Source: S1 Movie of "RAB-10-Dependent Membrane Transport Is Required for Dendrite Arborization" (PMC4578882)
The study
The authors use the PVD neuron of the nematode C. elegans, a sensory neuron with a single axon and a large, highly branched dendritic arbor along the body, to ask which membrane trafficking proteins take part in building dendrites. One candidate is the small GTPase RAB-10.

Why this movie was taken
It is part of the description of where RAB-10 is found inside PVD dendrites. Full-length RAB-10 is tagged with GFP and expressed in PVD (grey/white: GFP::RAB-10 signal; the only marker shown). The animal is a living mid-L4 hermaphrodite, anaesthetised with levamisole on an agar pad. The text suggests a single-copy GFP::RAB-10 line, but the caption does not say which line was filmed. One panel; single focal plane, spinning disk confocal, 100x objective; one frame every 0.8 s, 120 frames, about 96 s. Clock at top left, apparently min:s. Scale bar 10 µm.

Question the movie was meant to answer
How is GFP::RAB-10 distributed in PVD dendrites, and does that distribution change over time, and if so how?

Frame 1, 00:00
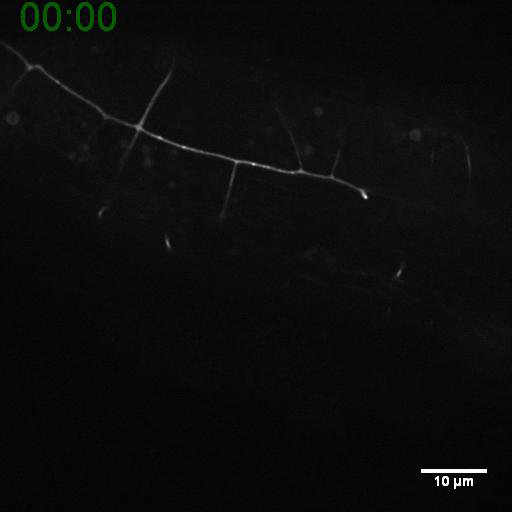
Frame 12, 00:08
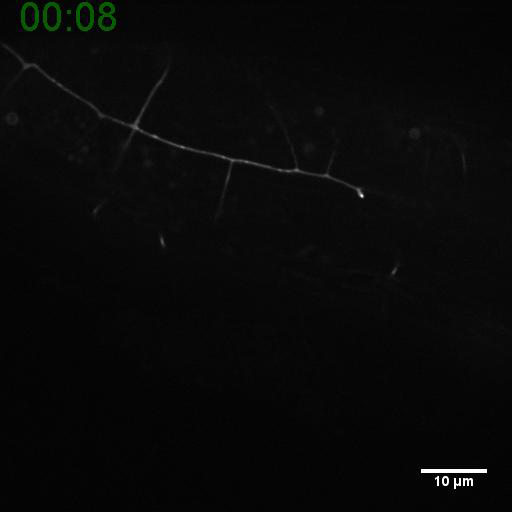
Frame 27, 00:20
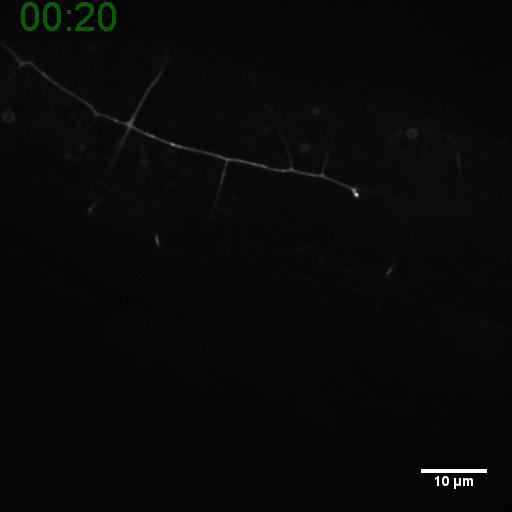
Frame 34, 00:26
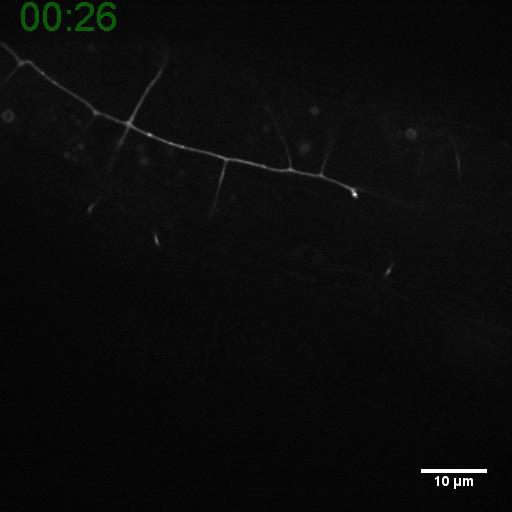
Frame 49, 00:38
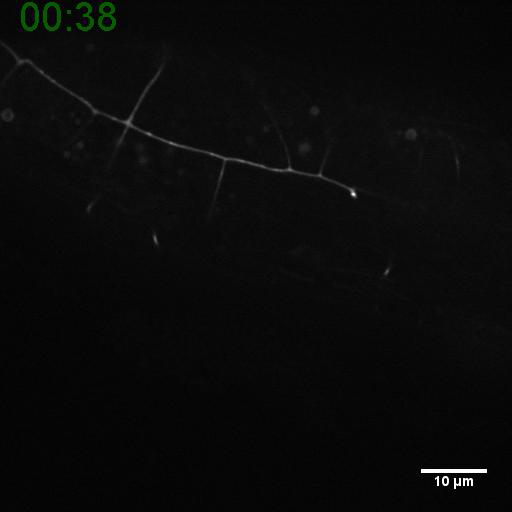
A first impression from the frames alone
RAB-10 carriers run both ways on the same stretch, often simultaneously, and pass each other; forward runs look faster. Discrete GFP::RAB-10 spots travel toward the visible end (about 1 to 2 µm/s) and back (about 0.5 to 1 µm/s) over more than 10 µm, and opposite-going spots overlap and separate around 00:46 to 00:48. Published work describes mostly one microtubule orientation in each PVD primary dendrite (PMC4669152), so one carrier class using opposing motors is my inference. The speed asymmetry could mean that different motors or loads drive the two directions. The soma is out of view, so outward and inward are not assigned.

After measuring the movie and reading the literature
RAB-10 carriers run both ways, faster one way
In one dendrite of one living worm, spots carrying the trafficking protein RAB-10 run in both directions, opposing spots clearly pass at least once, and the eight runs one way average about twice the speed of the eight runs the other way.

What cannot be settled comes first: one dendrite, one animal, no second movie, no motor or microtubule marker, and the cell body out of view. Cause, and which direction is outward, are untested.

RAB-10 is thought to ride on membranes that supply the growing PVD dendrite. In this movie, carriers do share one stretch in both directions. A drift-corrected kymograph of 51 µm shows tracks of both slopes with static branch points, and a detector found 15 forward and 14 backward segments above every shuffled control. I followed eight runs each way, the longest 34 µm forward and 22 µm backward.

Passing is narrower than first reported. Of three opposing encounters followed, one is a clear pass, at 46-49 s. One crosses in a crowded stretch where identity is insecure. In the third, near 88 s, only a slow backward track is seen afterwards.

The speed difference is real in this dendrite. Forward runs average 1.32 µm/s and backward 0.65, and 7 of 8 forward runs beat the fastest backward one. It survives joining runs that may be one carrier and dropping the reversing carrier. Against it as a general rule, the forward peak fell from 2.1 to 1.0 µm/s between halves. One bright carrier clearly reverses: 1.27 µm/s forward, a ten-second stall, then 0.64 back. That is a single case, though it argues against strictly one carrier class per direction.

The likeliest cause is ordinary: opposing motors on mostly one-way microtubules. PVD polarity is predominantly uniform in each primary dendrite, and genetics places RAB-10 with kinesin-1 against dynein (PMC4669152). Minority antiparallel tracks, or separate Golgi-derived and endosomal carriers (Fig 2), remain possible.

The source paper already states that these vesicles move bi-directionally. Its Figs 2, 6, 8, S3, S4, S5 and S10 show no movement, and I found no speeds in the passages searched. Two-way Rab10 movement is known in mammalian axons (PMC10005780), and two-way, reversing particles in PVD dendrites (PMC8364092). Left as new is a speed difference and one reversal for RAB-10 here.

The deciding test is kymographs from many animals, soma in view, in anterior and posterior dendrites. If motors set the speeds, the fast direction should swap relative to the soma between the two.

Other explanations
1. One motor type on antiparallel microtubules. FOR: polarity is only predominant; CPB-3 and CGH-1 particles also go both ways in PVD dendrites (PMC8364092). AGAINST: needs long minority tracks and does not by itself give two speeds. 15-20%; not excluded. 2. Two carrier classes, one per direction. FOR: RAB-10 overlaps a Golgi and an early-endosome marker (Fig 2D-E). AGAINST: one carrier reversed (1 case only). 25-30% as a contributor; compatible with opposing motors. 3. Sampling, levamisole, or a local property of this dendrite makes the asymmetry. FOR: 8 and 8 runs, one animal, forward peak drift. AGAINST: survives joining of runs and dropping the reversing carrier. About 50-55% as regards generality. 4. Drift, focus or display artefact. AGAINST: registered, static nodes, both signs together. Under 2%. 5. Opposing spots bounce, merge or exchange rather than pass. AGAINST for the 47 s case: the bright spot enters from one side and exits on the other; under 10% there. FOR in the 88 s case, where the forward spot is not seen afterwards.

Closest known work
Nearest, opened: PMC4578882 (source), same movie and same bi-directional statement; differs in having no speeds, passing or reversal. PMC4669152 (opened in passages): same neuron and protein, microtubule polarity by EBP-2 and a genetic kinesin-1/dynein balance; passages show EBP-2 time-lapse and DMA-1 FRAP, no RAB-10 carrier speeds. PMC10005780 (opened in passages): Rab10 organelles go both ways in mouse hippocampal axons, bias set by BDNF; axons, not worm dendrites. PMC8364092 (opened in passages): CPB-3 and CGH-1 particles run both ways and reverse in PVD dendrites, median 0.68 and 0.87 µm/s; different cargo. PMC7375809 and PMC9524629 (opened in passages): PVD microtubules, no RAB-10 carrier speeds found. PMC10035078 and PMC11423817 (abstract only): dynein moves dendritic late endosomes both ways; kinesin-1 needed for both directions of dense core vesicle transport. Left as new: only the speed difference by direction and the single reversal for RAB-10 in this dendrite.

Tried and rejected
Drift, display gain and hot pixels (frame 90): motion remains after registration and normalisation. Short runs driving the asymmetry: survives a 5 µm cut. Non-independent backward runs: survives joining and dropping the reversing carrier. Stability between halves: backward stable, forward not. Passing as a general habit: rejected, 1 clear pass of 3 encounters followed. Outward and inward: cannot be assigned. Snap-to-track null: poor near bright static spots, not relied on.

